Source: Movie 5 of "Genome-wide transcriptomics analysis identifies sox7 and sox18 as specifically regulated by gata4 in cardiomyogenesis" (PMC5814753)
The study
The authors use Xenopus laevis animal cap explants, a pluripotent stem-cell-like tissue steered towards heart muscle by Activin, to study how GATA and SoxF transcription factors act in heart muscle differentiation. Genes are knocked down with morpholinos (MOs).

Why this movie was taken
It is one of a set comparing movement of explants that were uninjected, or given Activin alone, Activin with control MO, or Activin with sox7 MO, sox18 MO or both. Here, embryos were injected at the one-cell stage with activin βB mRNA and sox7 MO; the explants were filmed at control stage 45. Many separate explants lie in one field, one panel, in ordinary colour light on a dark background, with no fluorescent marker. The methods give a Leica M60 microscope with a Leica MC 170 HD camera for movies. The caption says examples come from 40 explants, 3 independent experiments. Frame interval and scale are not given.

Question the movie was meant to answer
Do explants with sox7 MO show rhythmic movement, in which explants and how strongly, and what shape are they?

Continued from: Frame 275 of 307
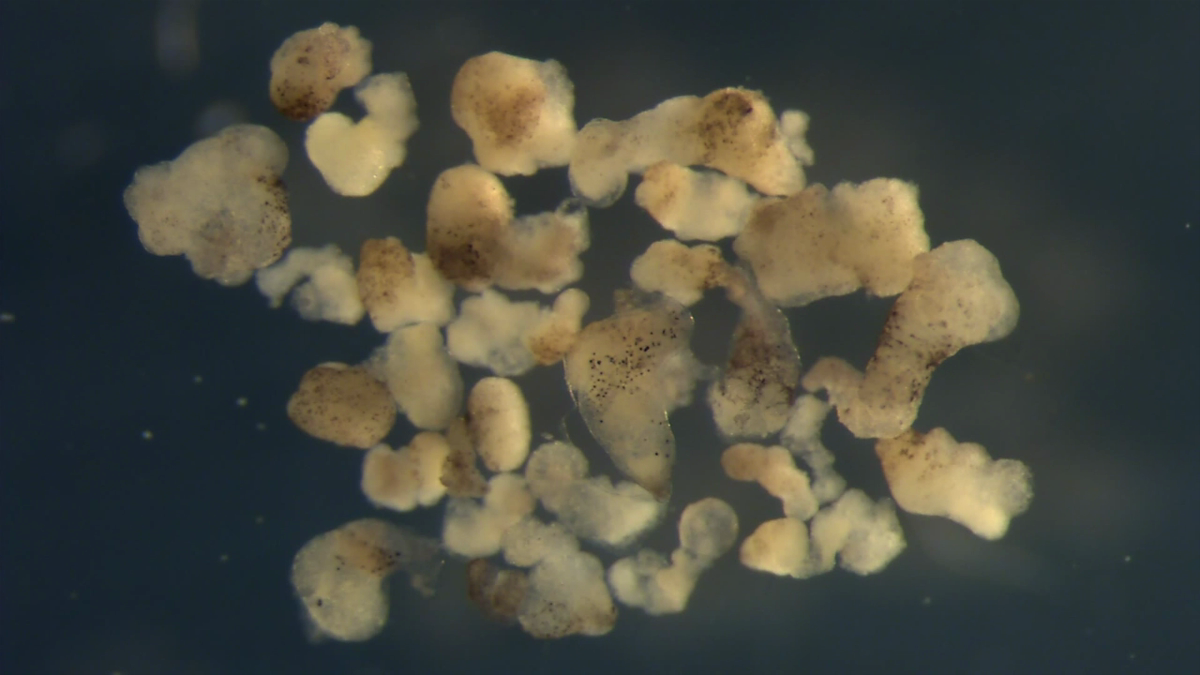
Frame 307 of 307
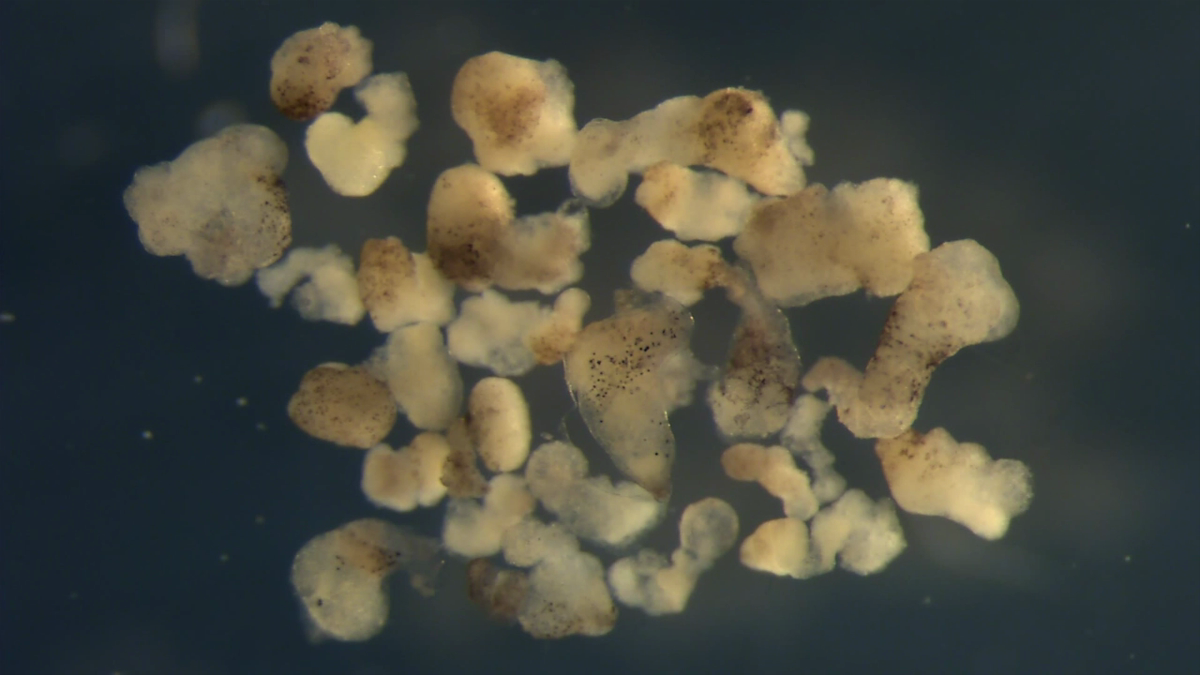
The explants finish the movie still beating. The blocky explant's notch contracts near frame 296, after its missed beat, and follows its corner with a shorter delay than before the miss, as a conduction path that had rested would. The balloon-headed explant peaks near frame 281, the paired lobes near 287, the two-toned and bent explants near 300, and the mottled tip is pulling again as the record ends.

About eight explants have therefore beaten repeatedly, with periods from about 31 to 70 frames, or very roughly 25 to 60 beats a minute if playback is at about 30 frames per second in real time. The other explants, including the thin-walled central, narrow-necked and elongated ones, show no rhythm. Loss of Sox7, if the morpholino worked, has not abolished beating, but most pulls are small and local. Whether they are weaker or rarer than normal must be judged against Activin plus control morpholino, and markers would have to separate fewer cardiomyocytes from weaker ones. The speckled oval has by now crept about 6% of its length.

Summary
Activin steers animal cap cells toward mesoderm and endoderm, including heart muscle (PMC13312917). Coupled cardiomyocytes should then beat without nerves or circulation, so movement reads out working muscle in caps given the sox7 morpholino. No marker here shows cell fate or knockdown.

Explants keep their mixed shapes through frame 307, but about eight of some thirty contract and recover repeatedly, each at its own rate and out of step with the others. The excursions are small, about 1 to 3% of an explant at most, and often confined to one lobe or edge. Independently, explants on one side of the group creep toward the centre from about frame 15 to the end, most of all the speckled oval (about 6% of its length). If playback is near 30 frames per second and real time, the record lasts about ten seconds; the true interval is unknown.

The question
Yes, some sox7 morpholino explants move rhythmically. The strongest local pull is at the notch of the blocky tan explant (corner every 31 frames; notch the same except for two missed beats). The balloon-headed explant (35 frames), the lobed explant with a mottled tip (40), the paired lobes (59) and the right part of the two-toned explant (64) follow. The small two-lobed cream explant (44) and the bent two-lobed one (about 70) are weaker, and the pale one touching the blocky explant (about 56) is faintest. The central, narrow-necked, elongated and speckled oval explants show no beat; deep or very weak beats could be missed. The supplied kymograph misses the moving edges, so it shows mainly drift.

In the Activin plus control morpholino movie, several explants move over most of their surface with larger excursions, often two to three times those here. In the sox18 movie only a few explants beat, and in the sox7 plus sox18 movie almost none does. Beating with sox7 morpholino thus looks reduced in strength, not abolished; one field each cannot give frequencies.

Shapes are mixed: rounded, lobed or constricted, elongated, and translucent with thin walls. Beating explants are mostly lobed, constricted or balloon-headed, and none can be called a heart from shape alone.

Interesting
1. The blocky explant's notch follows its corner by about 7 to 11 frames and skips the beats due near frames 114 and 267 while the corner keeps pulsing. Between the skips the delay grows from about 7 to 9 frames, then shortens to 6.5 after the second. This resembles progressive conduction block between two contractile patches. The skips are clear; the mechanism is a guess. Calcium or voltage imaging and gap-junction staining would test it.

2. Explants on one side creep while the opposite side and nearby particles stay put. The uninjected caps in the companion movie roll and glide much further without beating, as ciliated epidermis would make them. Residual cilia may drive the creep here, though settling or weak flow could too. Tracer beads, cilia staining and fixed explants would tell.

3. Explants sharing one treatment differ in shape, rate and whether they beat at all. Variation in Activin dose or cutting could leave different amounts of heart muscle in each. The variety is clear, the cause a guess. Co-inject a dose tracer, then compare troponin staining with each explant's beat.

